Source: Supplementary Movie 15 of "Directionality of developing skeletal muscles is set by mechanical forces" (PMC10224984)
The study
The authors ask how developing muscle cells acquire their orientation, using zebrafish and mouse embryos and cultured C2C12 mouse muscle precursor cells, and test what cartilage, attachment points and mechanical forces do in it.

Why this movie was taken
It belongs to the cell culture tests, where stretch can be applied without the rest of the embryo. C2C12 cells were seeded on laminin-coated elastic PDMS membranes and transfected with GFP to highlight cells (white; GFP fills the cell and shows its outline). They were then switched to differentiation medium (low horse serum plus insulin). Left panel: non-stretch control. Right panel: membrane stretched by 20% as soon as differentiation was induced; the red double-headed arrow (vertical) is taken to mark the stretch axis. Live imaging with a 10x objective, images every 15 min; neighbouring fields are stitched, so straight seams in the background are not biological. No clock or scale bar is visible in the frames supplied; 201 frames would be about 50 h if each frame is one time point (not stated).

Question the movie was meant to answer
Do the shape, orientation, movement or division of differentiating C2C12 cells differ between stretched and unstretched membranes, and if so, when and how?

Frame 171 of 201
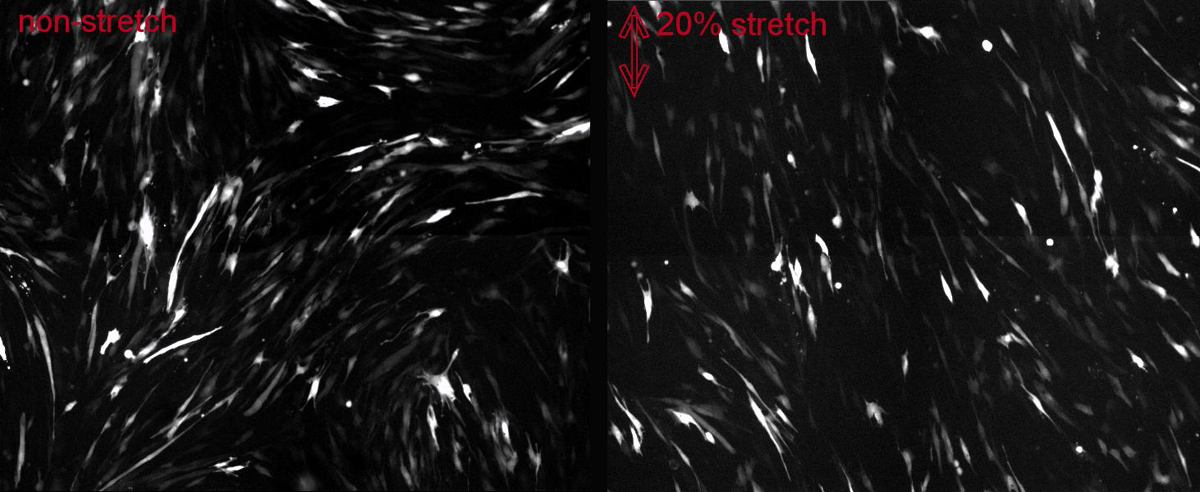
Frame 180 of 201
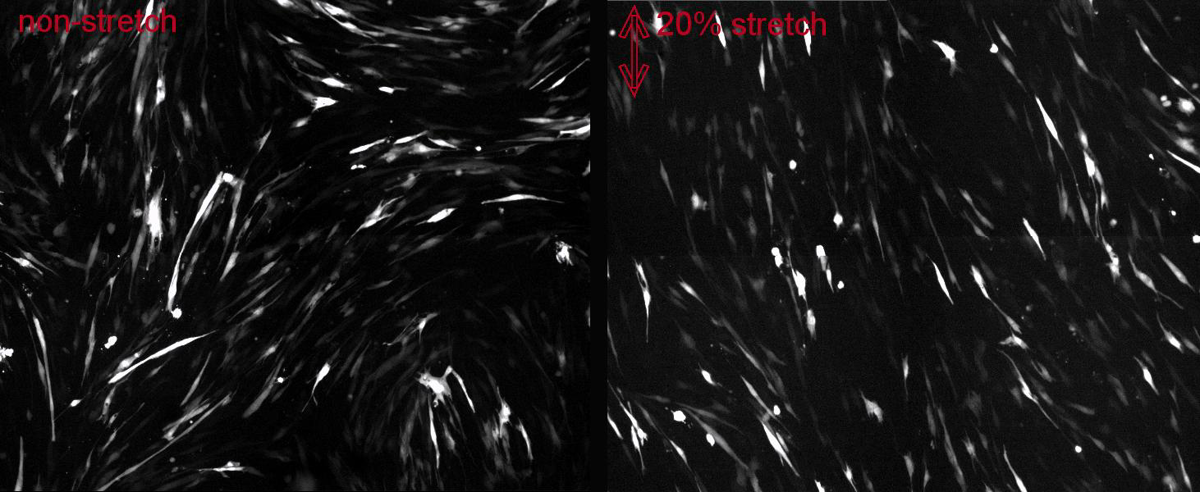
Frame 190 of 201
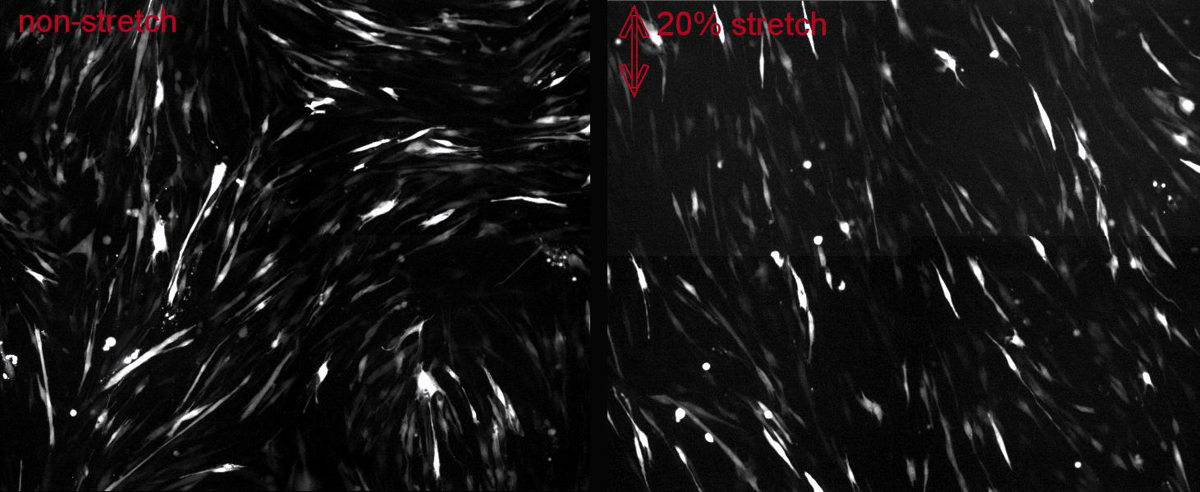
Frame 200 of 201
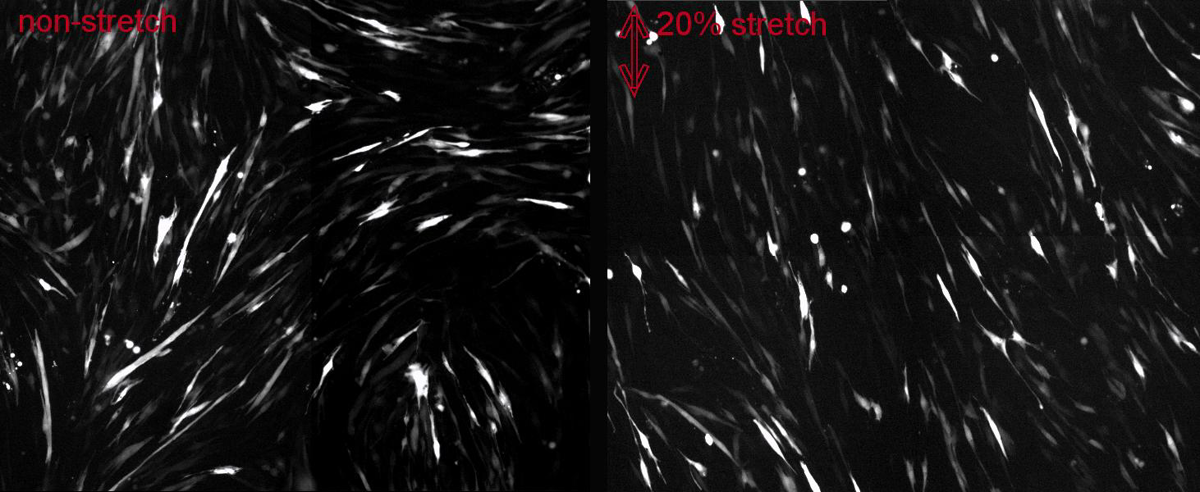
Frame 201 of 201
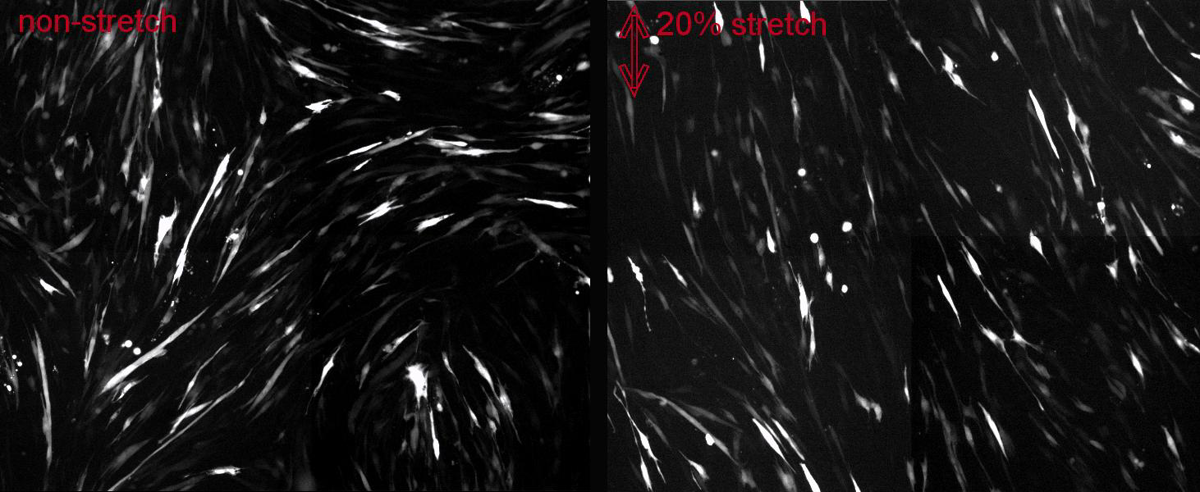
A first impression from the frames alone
One cell appears to gain length and partners in repeated sudden steps, like a fusion hub. This cell lengthens at its lower end at about frame 176, gains a second lit arm at 182 and advances abruptly at its upper end at about 196, ending much longer than at frame 172. Three one-frame jumps in one cell within about 20 frames (5 h at 15 min per frame) suggest serial fusion, perhaps because an already fused cell is more fusion-competent or is well placed end to end in its stream. Only the step at 182 has clear donor dimming. Saturation leaves overlap open for the other two.

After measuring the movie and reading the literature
One muscle cell probably fuses twice in succession
In the unstretched culture one bright muscle cell suddenly lights up two new stretches of cell 1.5 hours apart, and possibly a third 3.5 hours later, which fits stepwise fusion already known from growing muscle fibres; one cell cannot show that fused cells fuse more readily.

The tests that would prove this finding cannot be run: nuclei are unlabelled and there is one colour. What can be measured is one cell with three sudden steps.

When a GFP-bright cell fuses with a dark one, the dark cell should light up at once in its own shape and the bright one should dim. Two steps look like this in whole or part. At frame 176 the lower end is suddenly 24 px longer, the largest tip advance in 369 comparable links. At frame 182, 1.5 h later, a second parallel arm lights up from near background and the host's clipped fraction falls from 48% to 11%. These are the two largest of 376 sustained one-frame brightenings in both panels. The field did not shift or change brightness, and the bright neighbours seen before 176 remain after it.

Some measurements go the other way. At 176 the host does not measurably dim. Summed signal rises by a third at 176 and a quarter at 182 where simple sharing of GFP would keep it level; clipping can explain this but does not show it. A test on unclipped edge light was inconclusive. I put fusion at 0.93 for 182 and 0.75 for 176.

The step at 196 is weaker. The tip advances 14 px while mean brightness falls 7% and total signal is nearly kept. Several other cells make advances as large, it ranks 107th of 1,823 by isolation, and at a higher threshold it takes two frames. I put fusion at 0.45.

The hub claim needs the chance of a second fusion in fused and unfused cells. Here 1 of 4 hosts with visible fill steps shows more than one; the other three show one each in sampled frames. That neither supports nor excludes it, and bright hosts are easiest to see.

The source paper uses the movie for orientation and reports end-to-lateral fusion and branched myotubes from fixed cells. Serial fusion into a nascent myotube, beyond what random models predict, is in PMC8693863. The finding is therefore probably real and already known.

What may be left is small: after 182 the fork becomes nearly a single fibre within about 4.5 h as the host's old arm withdraws. This is 1 cell, that arm's tip was already withdrawing before 182, and no matched retractions were measured.

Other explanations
Bright neighbour sliding into line: about 0.02 for 182 (no bright source found), 0.1 for 176, 0.1 for 196.
Rapid protrusion or tip release: about 0.02 for 182 (whole parallel arm at once), 0.12 for 176, 0.42 for 196 (advance within the top 1-2% of ordinary links).
Open cytoplasmic bridge without full fusion: about 0.03 for each; not separable here.
Display, focus or gain change: field statistics are steady, so rejected as a field-wide cause; clipping still prevents a GFP balance.
For the hub reading: chance clustering, or easier detection in bright hosts, is at least as likely (0.5 or more). The 1-of-4 count cannot separate it from true raised competence.

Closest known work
Nearest: PMC8693863 (opened in passages). Live primary mouse myoblasts: after bi- and trinucleated cells form, they 'expanded rapidly through several fusion events with mononucleated cells'; random and size-weighted simulations did not match. Same: serial content mixing into one cell, and the hub idea. Differs: ERK inhibition, primary cells, nuclei and two-colour labels.
PMC7854756 (opened in passages): live fusion, myotube-to-myotube fusion, branched myotubes when TGF-beta is inhibited; differs in drug treatment, and the passages read do not describe branch withdrawal.
PMC13594122 (opened in passages): uses fluorescence mixing to detect fusion; asks where in the tissue, not how often per cell.
PMC10912675 (opened in passages): 68 nuclei from 6 fibres traced back to fusion into the syncytium.
PMC5812636 (abstract opening only): two-colour fusion monitoring.
Left as new: at most the withdrawal of one arm after side-to-side fusion, n = 1.

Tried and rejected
Isolation score: finds 182 and 176, not 196. Off-axis tail test for dilution: values vary as much between ordinary frames as across the steps, inconclusive. First tip-advance script failed by a coding error, rerun in a check. Threshold 100 merges the host with its neighbour from 176 to 191, so its totals there were not used; threshold 180 loses the cell after 182. Search for second steps in the other hosts was by eye in sampled frames only, and that at frame 154 is too crowded to score. Host viewed from frame 120 in sampled frames: no earlier fill step seen.

